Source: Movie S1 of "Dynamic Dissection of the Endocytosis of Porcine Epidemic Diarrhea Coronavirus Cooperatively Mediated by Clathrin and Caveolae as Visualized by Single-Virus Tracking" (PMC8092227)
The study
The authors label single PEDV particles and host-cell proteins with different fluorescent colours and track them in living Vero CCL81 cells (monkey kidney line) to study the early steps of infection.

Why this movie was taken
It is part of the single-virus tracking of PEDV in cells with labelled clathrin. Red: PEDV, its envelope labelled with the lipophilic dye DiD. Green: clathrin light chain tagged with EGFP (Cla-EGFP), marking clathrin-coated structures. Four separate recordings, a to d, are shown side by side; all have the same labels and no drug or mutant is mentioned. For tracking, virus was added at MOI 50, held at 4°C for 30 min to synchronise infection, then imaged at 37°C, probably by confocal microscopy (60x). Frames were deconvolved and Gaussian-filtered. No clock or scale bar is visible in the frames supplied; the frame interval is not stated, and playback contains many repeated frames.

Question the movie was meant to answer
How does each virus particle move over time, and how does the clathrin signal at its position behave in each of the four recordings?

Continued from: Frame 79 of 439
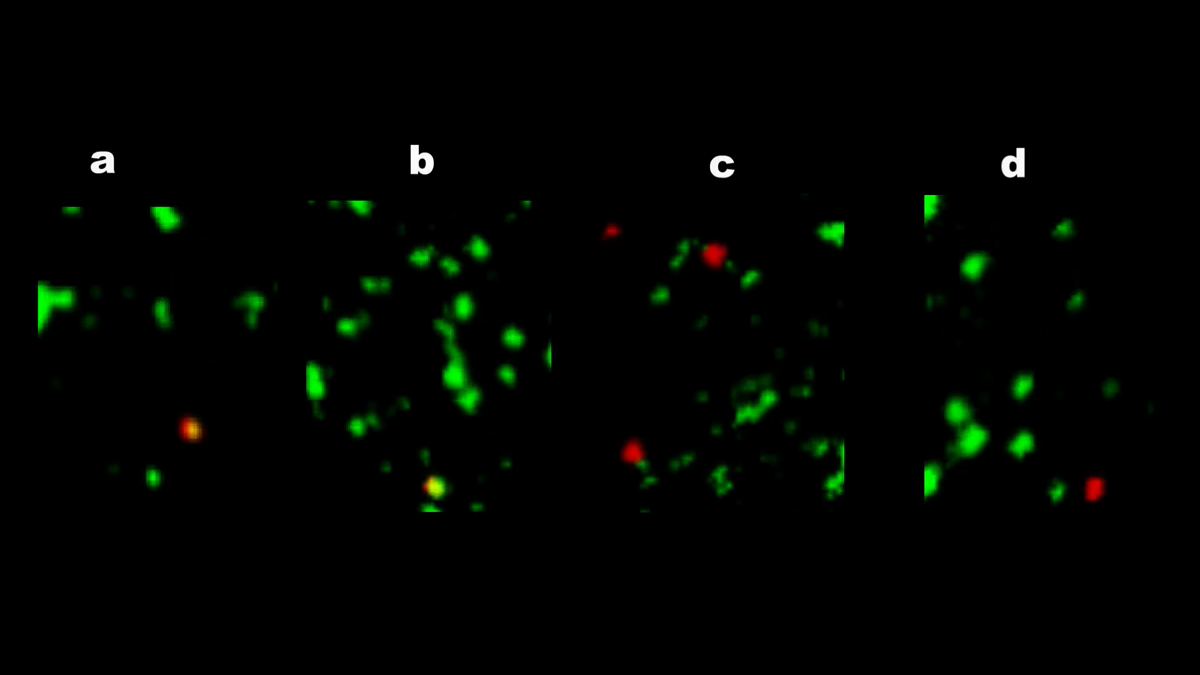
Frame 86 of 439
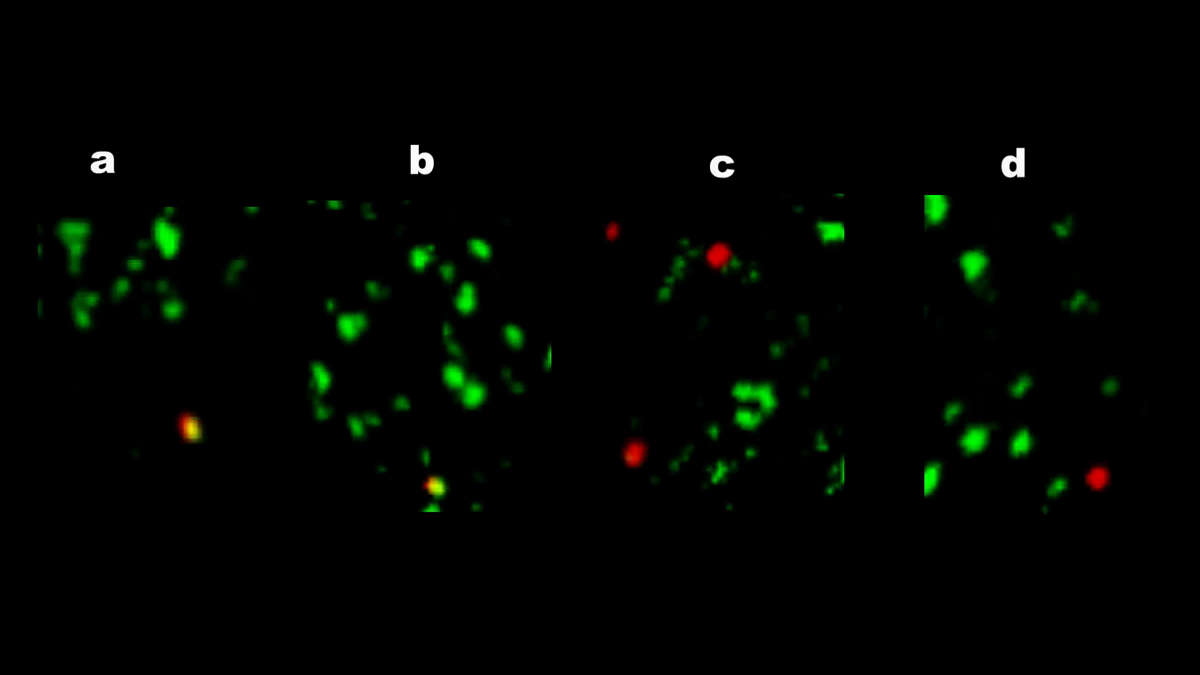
Particle a and its clathrin still share one site but shift relative to each other: Cla-EGFP moves from the particle's centre to one side, leaving the two signals side by side, then overlaps it again. Such a swing without net gain or loss fits a virus and coated structure jostling within one site better than coat growth or release. A small clathrin spot nearby vanishes, while the larger bodies farther off are rearranged again.

Particle b stays put with its off-centre clathrin. The beaded body above it thins and separates into spots, consistent with a tubular endosomal or Golgi element breaking up.

In c, a beaded row of clathrin briefly reaches the upper particle's edge, then draws back without covering it. The lower particle loses the spots that lay against it, so that contact was passing. The patchy cluster between them closes into a ring, then opens, as clathrin around an endosome might appear.

Particle d edges away from its clathrin neighbour, still clathrin-negative, so proximity again did not lead to capture.

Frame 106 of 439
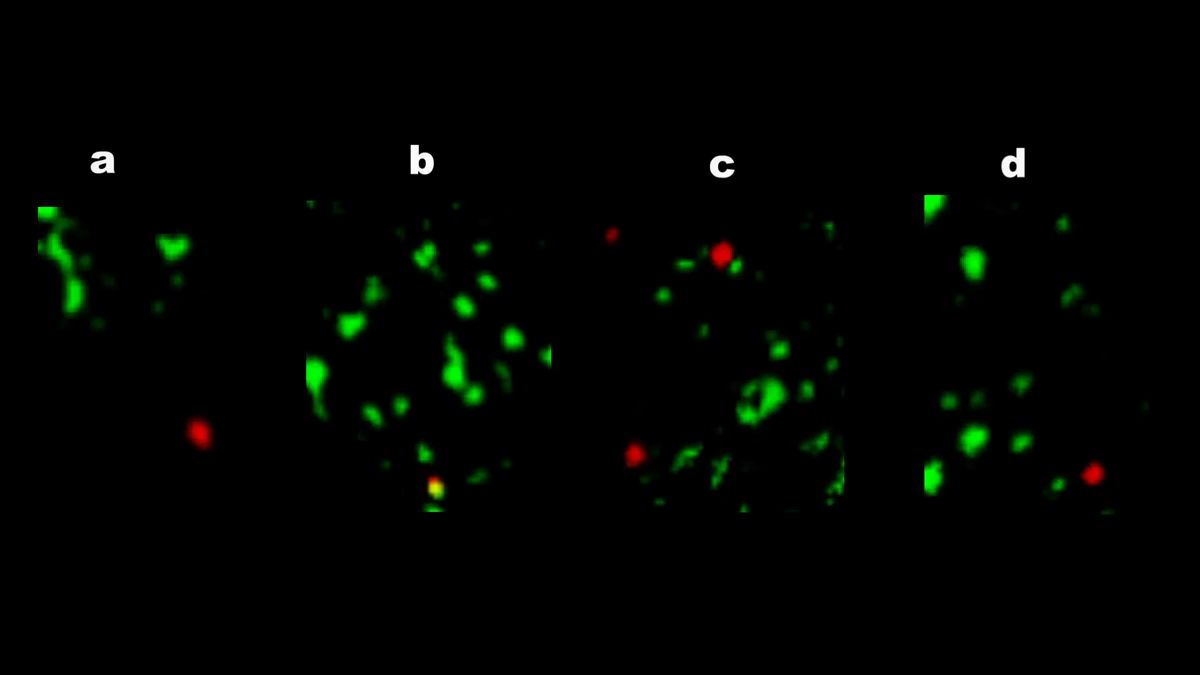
Particle a has lost its clathrin, the first change here that looks like real coat release. Cla-EGFP overlaps the virus at first, dims in one recorded step, is undetectable by the next and stays absent through two more, while DiD persists. Large clathrin bodies in the same cell are bright again during this absence, and no clathrin spot is left beside the virus, so a general signal drop or simple sideways separation is less likely. In other cells, auxilin and Hsc70 strip the coat soon after scission, also from vesicles carrying a virus (PMC2667253); that probably happened here, leaving PEDV in an uncoated vesicle. Coat disassembly without internalisation, or clathrin alone leaving focus, remains possible. The particle then shifts slightly back and forth, not yet directed transport.

Particle b keeps its clathrin, now off-centre again. In c, clathrin touches the upper particle's edge, then becomes separate flanking spots; the lower particle holds a faint edge signal over three recorded steps and then loses it, too weak and brief to count as a coat. Particle d shifts slightly and stays clathrin-negative.

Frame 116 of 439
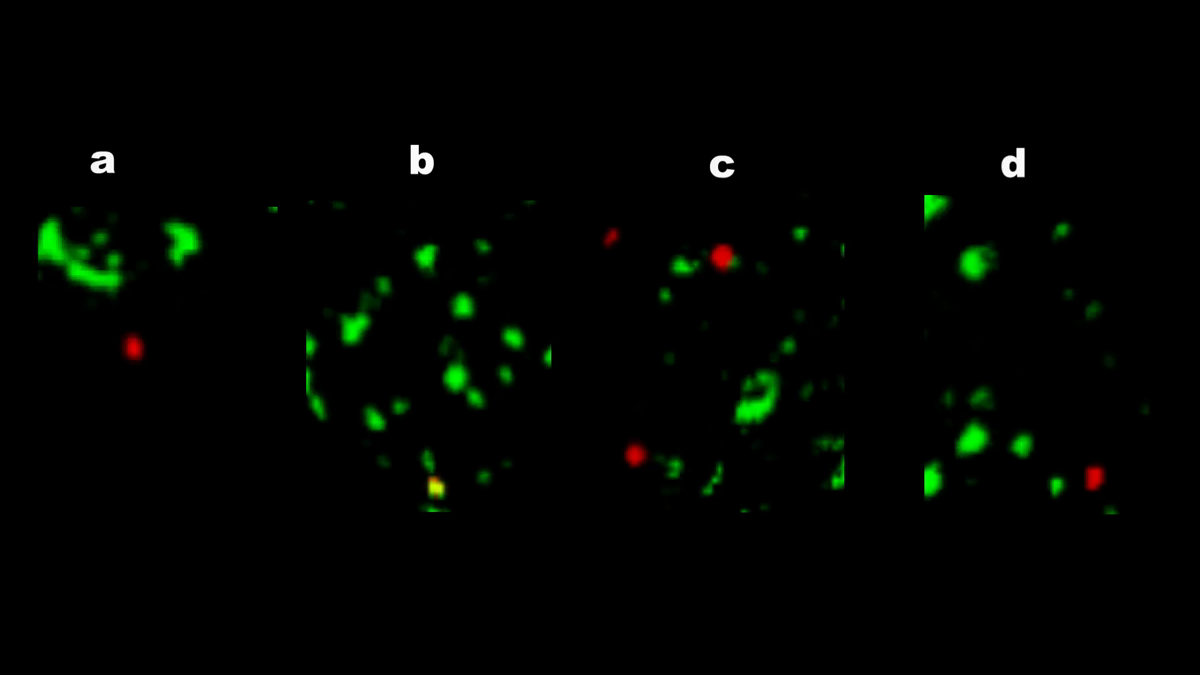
Particle a sets off soon after losing its clathrin. It travels four to five times its own width in two recorded steps, the second shorter but in much the same direction, toward the large clathrin bodies, and it stays free of Cla-EGFP throughout. Those bodies change shape without shifting along with it, so drift of the whole cell is unlikely. After so long at nearly one site, this strengthens the reading that the coat was shed from an internalised vesicle now free to move. Such a run suits motor-driven transport, probably dynein on microtubules if those bodies are perinuclear endosomes or Golgi, but neither tracks nor compartments are labelled. Sliding along the cell surface remains possible, and a gap still separates virus from clathrin.

Particle b stays put, its clathrin again covering more of it. In c, the clathrin ring opens into an arc and the upper particle loses one flanking spot; neither tracked particle becomes coated. Particle d barely moves and stays clathrin-negative.

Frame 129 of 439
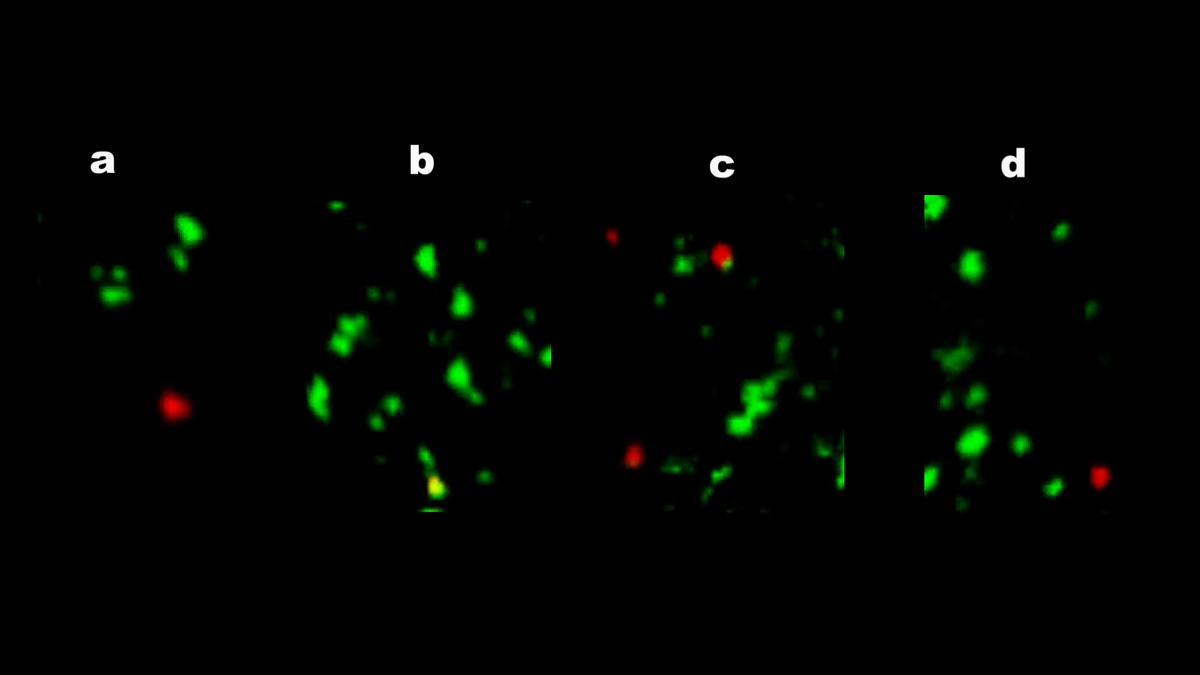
Particle a now reverses. It first continues toward the clathrin-rich region, almost reaching a two-lobed body, then in one recorded step lies about five or six of its own widths back in the opposite direction. It carries no detectable Cla-EGFP before or after. Endocytic vesicles in other cells often reverse when dynein and kinesin compete, so this probably reflects bidirectional microtubule transport, and it weakens my picture of a steady inward run. The particle is also broader after the jump, so a second virion could have joined or replaced it. Its near-contact with clathrin led to no visible re-coating or delivery, and the large bodies there shrink to a few spots, perhaps by leaving focus.

Particle b stays put with its clathrin, now touched by the spot above. In c, a small clathrin spot overlaps the upper particle's edge and persists over several recorded steps, possibly an early coat but still within the range of past contacts; the lower particle stays bare. Particle d shifts slightly, clathrin-negative.

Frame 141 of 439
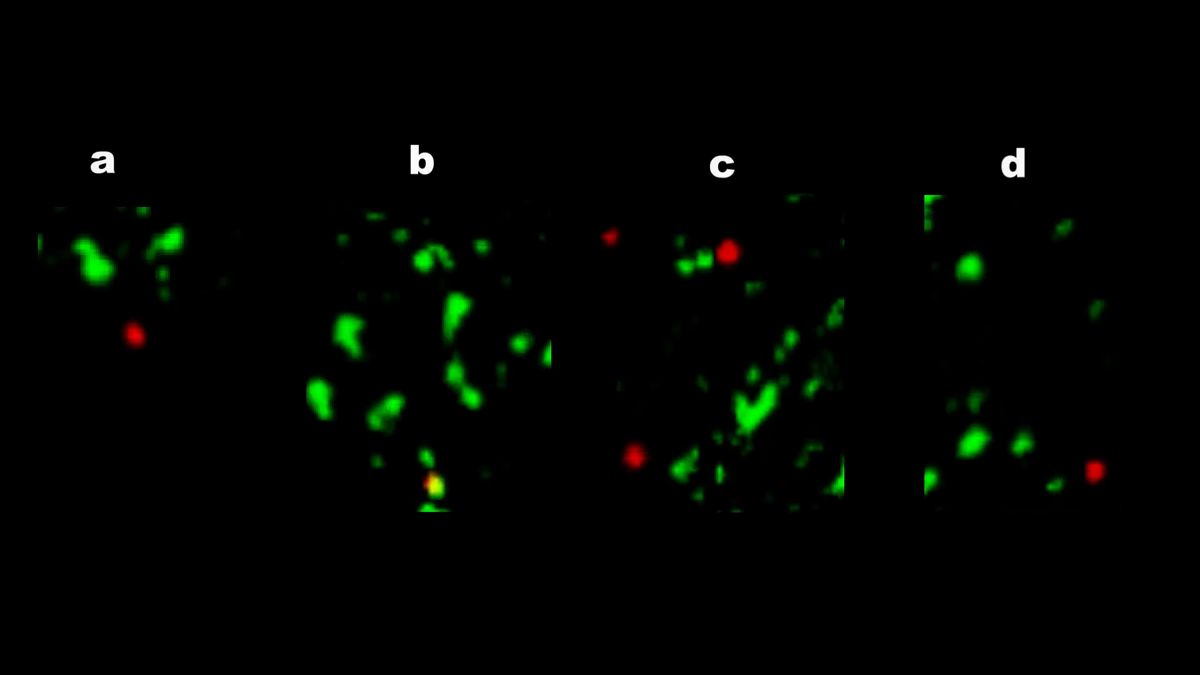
Particle a turns back toward the clathrin-rich region, shifting by less than its own width and then running about three widths in one recorded step, still without detectable Cla-EGFP. This second reversal favours bidirectional, probably microtubule-based, transport of an uncoated vesicle over simple drift. DiD stretches roughly along the path before the long step, then becomes compact. That weakens my suggestion that a second virion had joined; movement during exposure or a deformed carrier could explain the broad shape. The virus ends short of the reshaped clathrin bodies, so delivery to them is not shown.

Particle b stays put with its clathrin, which swings off-centre again. In c, the upper particle loses the edge spot I raised as a possible early coat, while a beaded row touches its other side and then separates, so passing contact fits better. A larger DiD-positive body appears briefly near the small third particle, perhaps a virion cluster crossing focus. The lower particle stays essentially bare. Particle d shifts slightly, clathrin-negative, while nearby clathrin fades.

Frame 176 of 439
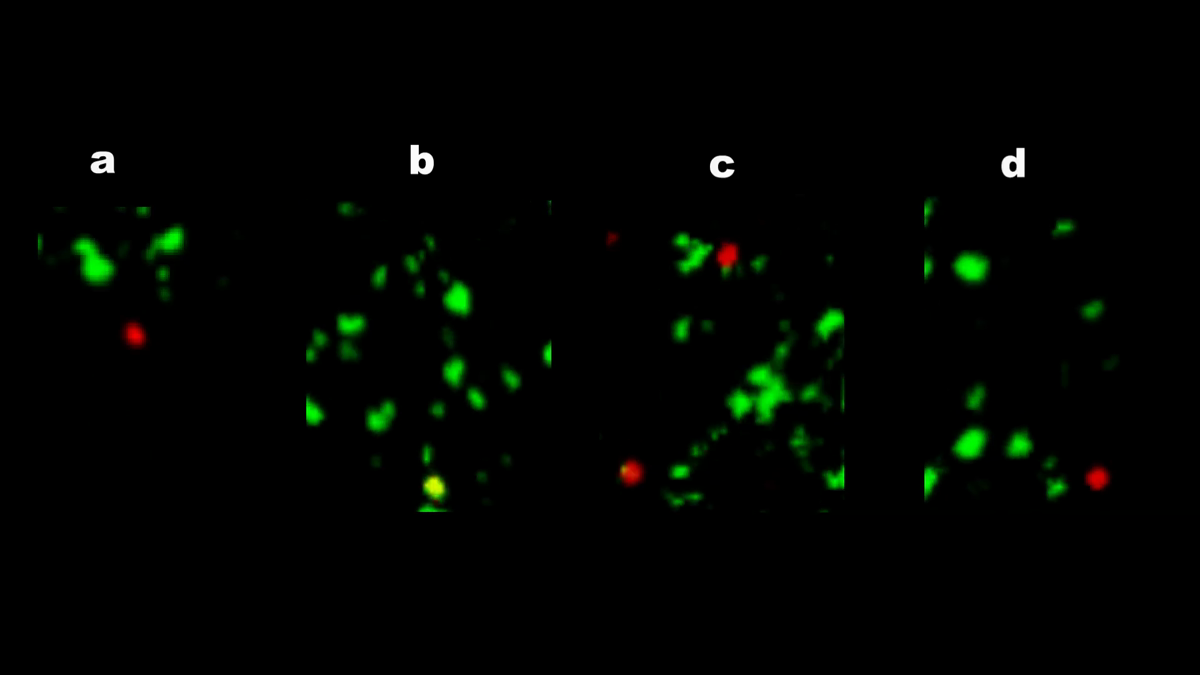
Particle b is still accumulating clathrin. Its Cla-EGFP rises to more than twice the starting level, the highest so far, and moves from an off-centre position to lie almost over the virus, while the other clathrin in that cell becomes dimmer. Fading of the dye or a field-wide focus change would not favour one site, so this fits a growing coat around a virus held in place, though alignment of virus and pit along the viewing axis could contribute. There is no uncoating yet.

In c, the lower particle leaves its long-held position, shifting by about half its own width in one recorded step. It then stays there, and two steps later a faint Cla-EGFP spot appears within its outline. This could be early coat recruitment or arrival at an existing pit, but a spot passing above or below it over one step is not excluded. The upper particle remains flanked by clathrin, with a small spot touching its edge again. The branched body in that field stretches, then becomes lobed clumps, as a mobile endosomal or Golgi element might.

Particle d shifts slightly, clathrin-negative. In a, virus and every clathrin body are completely unchanged, so that recording has probably ended; the stillness is not an arrest of transport.

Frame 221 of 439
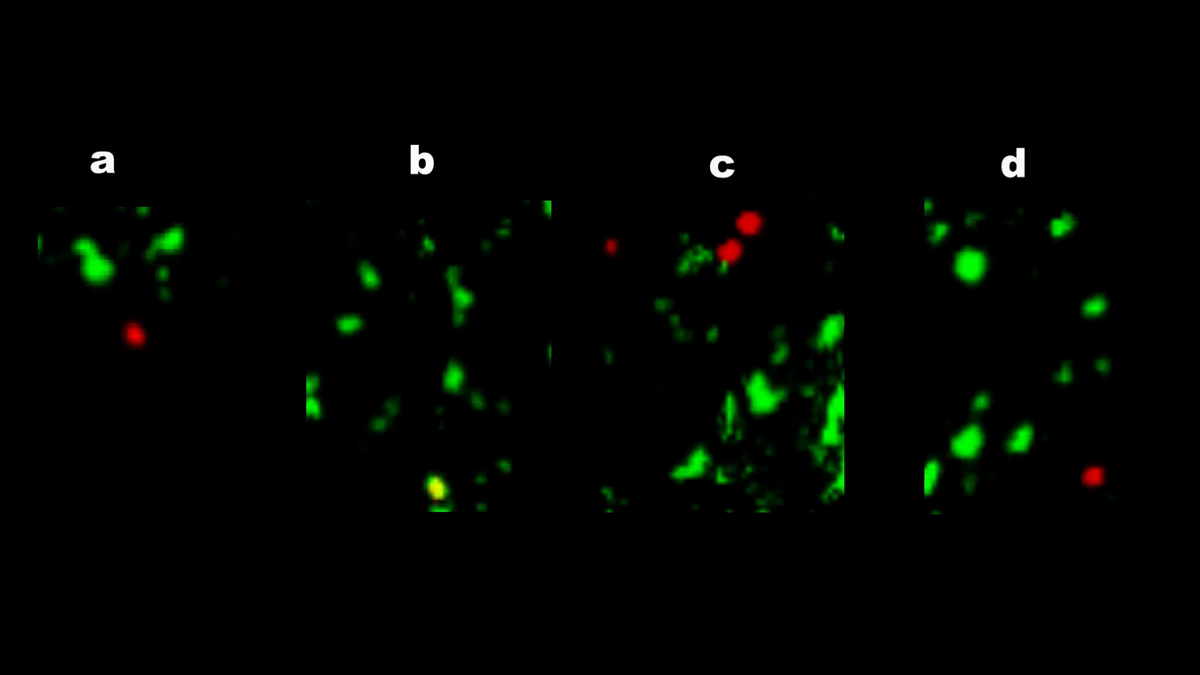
Particle c (lower) switches from long confinement to a fast run, and it does so without a sustained clathrin coat. The faint Cla-EGFP I raised as possible recruitment is gone by the next recorded step, and the virus then stays nearly put. It sets off with a step of just over one of its own widths, then covers about six widths in the next, drawn out along its path. It merges in outline with the upper particle and separates beyond it two steps later. The first short step on the way to the long one makes replacement by another virion less likely, and the stretch fits fast movement during exposure, probably motor-driven transport on microtubules. The clathrin at its trailing end was already there and stays behind, so it is not cargo. Uptake may have been clathrin-independent or occurred before recording; surface movement remains possible.

The upper particle holds its place, so the encounter was a pass, not fusion. Particle b's clathrin reaches a plateau, steady and centred on the virus at nearly two and a half times its starting level, while the rest of that cell's clathrin grows dimmer; this suits a pit that has finished growing but not yet released. Particle d shifts slightly and remains clathrin-negative. Recording a stays unchanged.

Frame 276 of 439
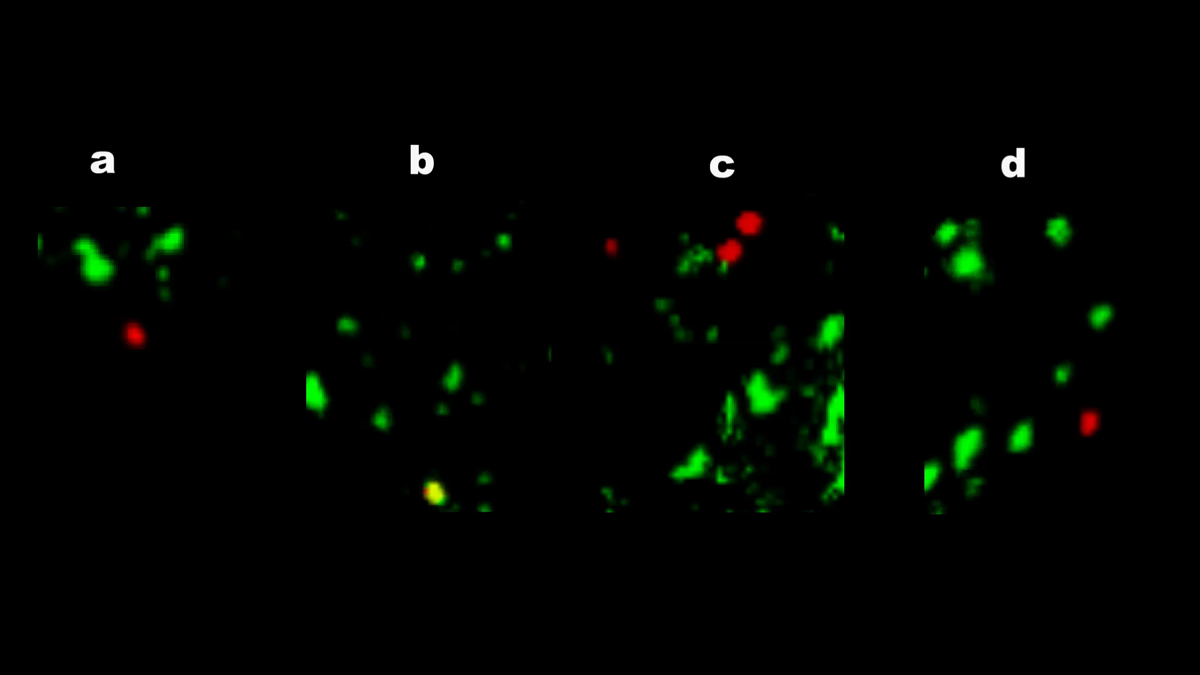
Particle d switches from slow creep to a rapid run, still without detectable Cla-EGFP. It shifts by less than its own width over ten recorded steps, then moves about two widths in the next, while the clathrin bodies around it do not shift along with it, so drift of the whole cell is unlikely. This probably marks a vesicle engaging motors on microtubules after uncoated uptake, or after losing its coat before recording; sliding on the cell surface is not excluded. The run brings it nearer a clathrin spot, but a gap remains. That spot's brightening says little, because several bodies in the field dim and recover together.

Particle b stays put with its clathrin still on its plateau, covering most of the virus and well over twice its starting level, although the cell's other clathrin has faded to about half. A large clathrin body appears beside it and then fades or leaves without changing this. So long a hold after the gain suggests a mature but stalled pit.

Every particle and clathrin body in c is unchanged, so that recording has probably ended, as in a; its two touching virions say nothing about lasting attachment.

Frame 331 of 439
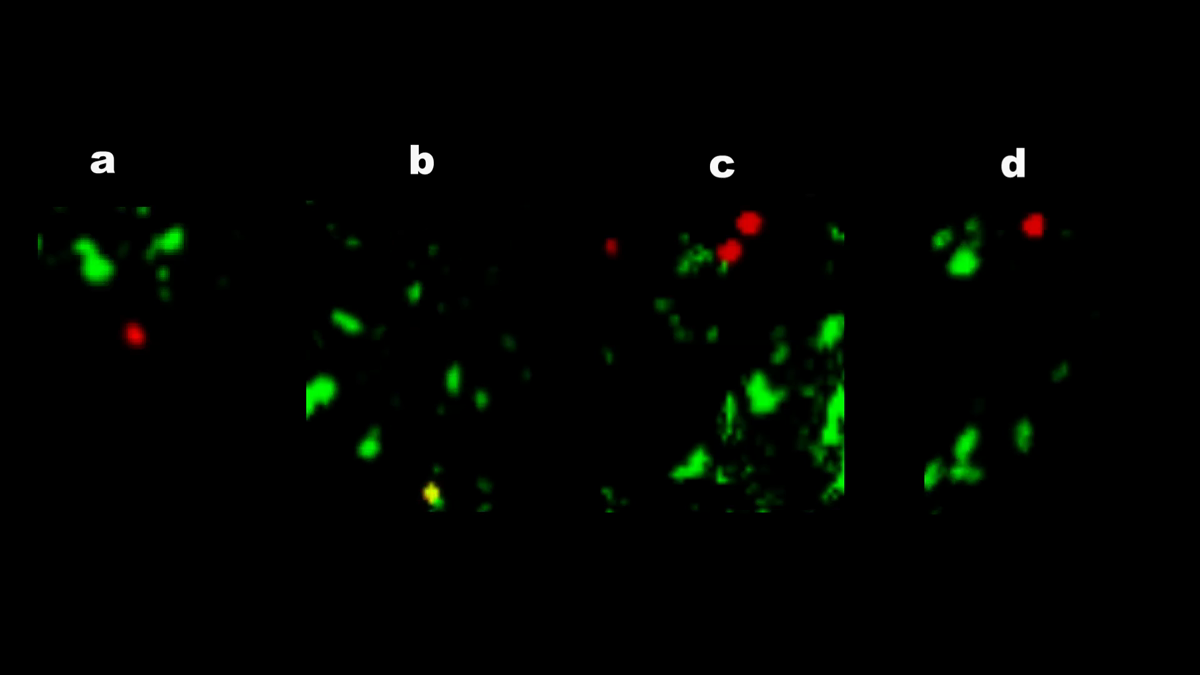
Particle d extends its run into directed, long-range transport, still without a clathrin coat. After a small backward shift, it passes close by a clathrin spot, then crosses the cell in steps of roughly one to two and a half of its own widths, more than eight widths net. It pauses for a step, slips back by half a width, then moves on about one and a half widths, ending beside the clathrin cluster on the far side. This stop-and-go movement supports my reading of a vesicle on microtubule motors, though unlabelled tracks and membranes still leave surface transport possible.

Several clathrin bodies along the route dim or vanish. One at the stopping place flickers on and off at the same position and faintly touches the virus's edge during the pause, but does not leave with it, so the virus did not visibly collect clathrin. Repeated return to one place suits a body crossing the focal plane better than disassembly. A gap to the far cluster persists, so delivery is not shown.

Particle b remains confined with its clathrin, which stays on its plateau for most of the interval, then dims by about a quarter and swings to one side before overlapping again. This may be the start of separation, but not yet release. Recordings a and c remain unchanged.

